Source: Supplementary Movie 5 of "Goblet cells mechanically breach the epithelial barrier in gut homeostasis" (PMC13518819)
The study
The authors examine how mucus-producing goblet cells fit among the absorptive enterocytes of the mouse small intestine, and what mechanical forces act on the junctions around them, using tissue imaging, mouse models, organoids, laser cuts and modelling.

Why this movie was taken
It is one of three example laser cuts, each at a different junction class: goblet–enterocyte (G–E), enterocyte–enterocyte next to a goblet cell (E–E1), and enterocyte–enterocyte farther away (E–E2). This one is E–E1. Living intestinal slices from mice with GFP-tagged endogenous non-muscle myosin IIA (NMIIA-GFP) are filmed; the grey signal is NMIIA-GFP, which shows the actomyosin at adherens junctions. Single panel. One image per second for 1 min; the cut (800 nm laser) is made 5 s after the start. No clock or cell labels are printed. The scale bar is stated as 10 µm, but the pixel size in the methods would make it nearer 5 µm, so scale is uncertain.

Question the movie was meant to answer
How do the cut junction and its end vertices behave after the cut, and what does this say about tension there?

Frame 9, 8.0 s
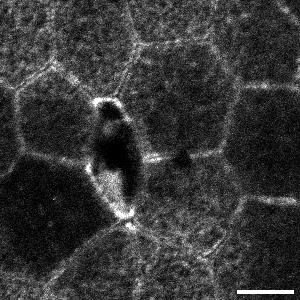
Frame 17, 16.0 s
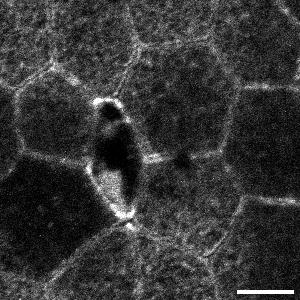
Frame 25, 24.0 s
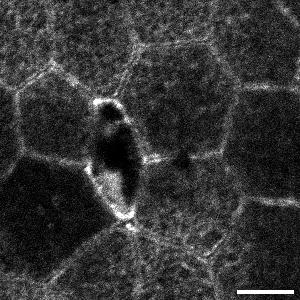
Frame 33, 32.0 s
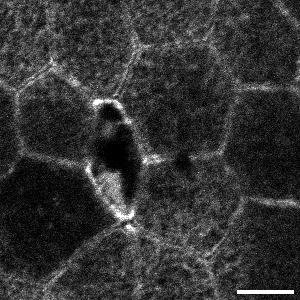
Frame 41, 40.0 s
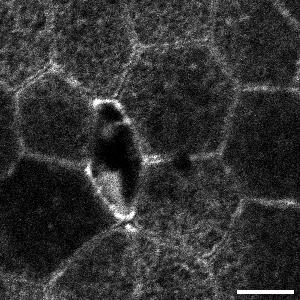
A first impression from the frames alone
A goblet-touching junction loses its myosin belt signal but barely recoils. Seen: a full-width stretch of the belt goes dark at 5 s. The vertices then stay within 1% of their original spacing to 59 s, the stubs stay aligned, and the goblet end remains myosin-rich. Myosin abundance and mechanical release are therefore uncoupled here. Inference: the junction may carry low net tension, the terminal web may carry the load, or the laser may have bleached the belt without severing it. The movie cannot choose among these.

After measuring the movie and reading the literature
Laser-cut junction beside goblet cell barely recoils
In one filmed example, a laser erased part of the myosin belt between two gut cells beside a goblet cell and the ends of that junction hardly moved for nearly a minute; the paper already reports low recoil here, and the movie cannot prove the junction was really severed.

No test here can show that the junction was severed: there is one E-E1 movie and no actin, membrane or cadherin label. Everything below is limited by that.

The junction joins two enterocytes and ends on a goblet cell, where its myosin belt is brightest. At frame 6 the laser removes a compact round patch of signal from the belt and from the cytoplasm on both sides. The dark stretch covers about a quarter of the junction, is complete in one frame, neither widens nor refills, and leaves the stubs in line.

The end vertices hardly move in this one cut. Spacing changes by -0.20 px at 5-9 s and +0.67 px (0.9%) at 50-59 s; the same tracker recovers a synthetic 0.5 px stretch as 0.51 px. The early null is firm. Later, about half a pixel of slow lengthening is probable: it lies within uncut pairs overall but 2.5-3 sd above uncut parallel pairs. Tissue around the spot does not open, although a synthetic 1 px opening is recovered. The first reader's observation is confirmed.

Neither of the other two cut movies shows a prompt step, so none is seen in 3 of 3. The far junction (E-E2) then lengthens by about 4 px, slowly, while uncut parallel pairs spread by about 2 px. The order E-E2 above E-E1 agrees with the paper, but single examples with slow rises do not demonstrate a 10-fold difference in initial recoil.

The favoured explanation is low tension released along the junction (about 0.5), an inference. Bleaching without full severing (about 0.32) fits the fixed round spot and the absence of any opening; a published protocol warns of it. Lack of recovery leans towards damage, and another group uses that test, but slowly exchanging filaments could behave the same way. Load held by the apical web is possible (about 0.15). 'Uncoupled' is too strong for one junction with no active-myosin or severing marker.

The result is in the source paper. Its text and Fig. 3 legend report low E-E1 recoil, about 10-fold below E-E2 and not different from goblet-enterocyte junctions, with comparable active myosin at E-E1 and E-E2. The reviewer reply says myosin accumulation need not mean tension and concedes that laser bleach obscures small recoils. The figure image could not be opened. Separation of recoil from a tension marker is known in Xenopus.

What is left is a caution: these example movies do not themselves show that the junctions were severed. Low interest.

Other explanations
(1) Laser bleached the myosin-GFP without fully severing the belt, about 0.32. For: compact round spot, fixed edges; neither junction nor surrounding apical tissue opens; no prompt step in 3 of 3 movies; authors' reply says recoil is 'partially obscured by the junctional bleach associated with laser ablation' and is small; a protocol warns that too little power only bleaches. Against: no recovery in 55 s, though slowly exchanging filaments could also do that; pooled E-E2 cuts reportedly recoil with the same described protocol. (2) Cut made, but medial web or neighbours hold the load or resist motion, about 0.15. For: precedent in Xenopus. Against: the spot also covered apical cytoplasm, yet nothing around it opened; not decisive, since the web may not have been cut. (3) Tracking, drift or focus artefact hides recoil, about 0.03: largely excluded by synthetic controls.

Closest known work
PMC13518819 (source, opened): nearest; same experiment, same class-level result; what remains is the severing caveat, which the review file partly concedes. PMC6424563 (anillin, Xenopus; passages opened): junction recoil uncoupled from a junctional tension marker because medial-apical actomyosin bears load; different tissue and perturbation. PMC11518831 (C. elegans spermatheca; passage opened): non-recovery over 30 s used to separate severing from bleaching. PMC10366990 (Drosophila recoil protocol; passages opened): weak laser power bleaches without rupture. PMC5241865 (EpCAM, enterocytes; searched within, no ablation or recoil matches).

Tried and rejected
Repeated or spliced frames (none). Drift (about 2.3 px, shared by the field; each vertex tracked separately). Tracker too weak (rejected). Gap growth in place of vertex motion: constant in the main movie; in Movie 4 it widens from 17 to 21.5 px, which edge bleaching could also give. Opening of the surrounding apical tissue: none in the main movie; Movie 6 +0.60 px late, within its control range -0.38 to 0.97. First control-pair script failed, replaced. Movie 6 exponential fit hit its bound, so its rate is only a slope. Searches for bleach-versus-cut controls at junctions found no closer match.

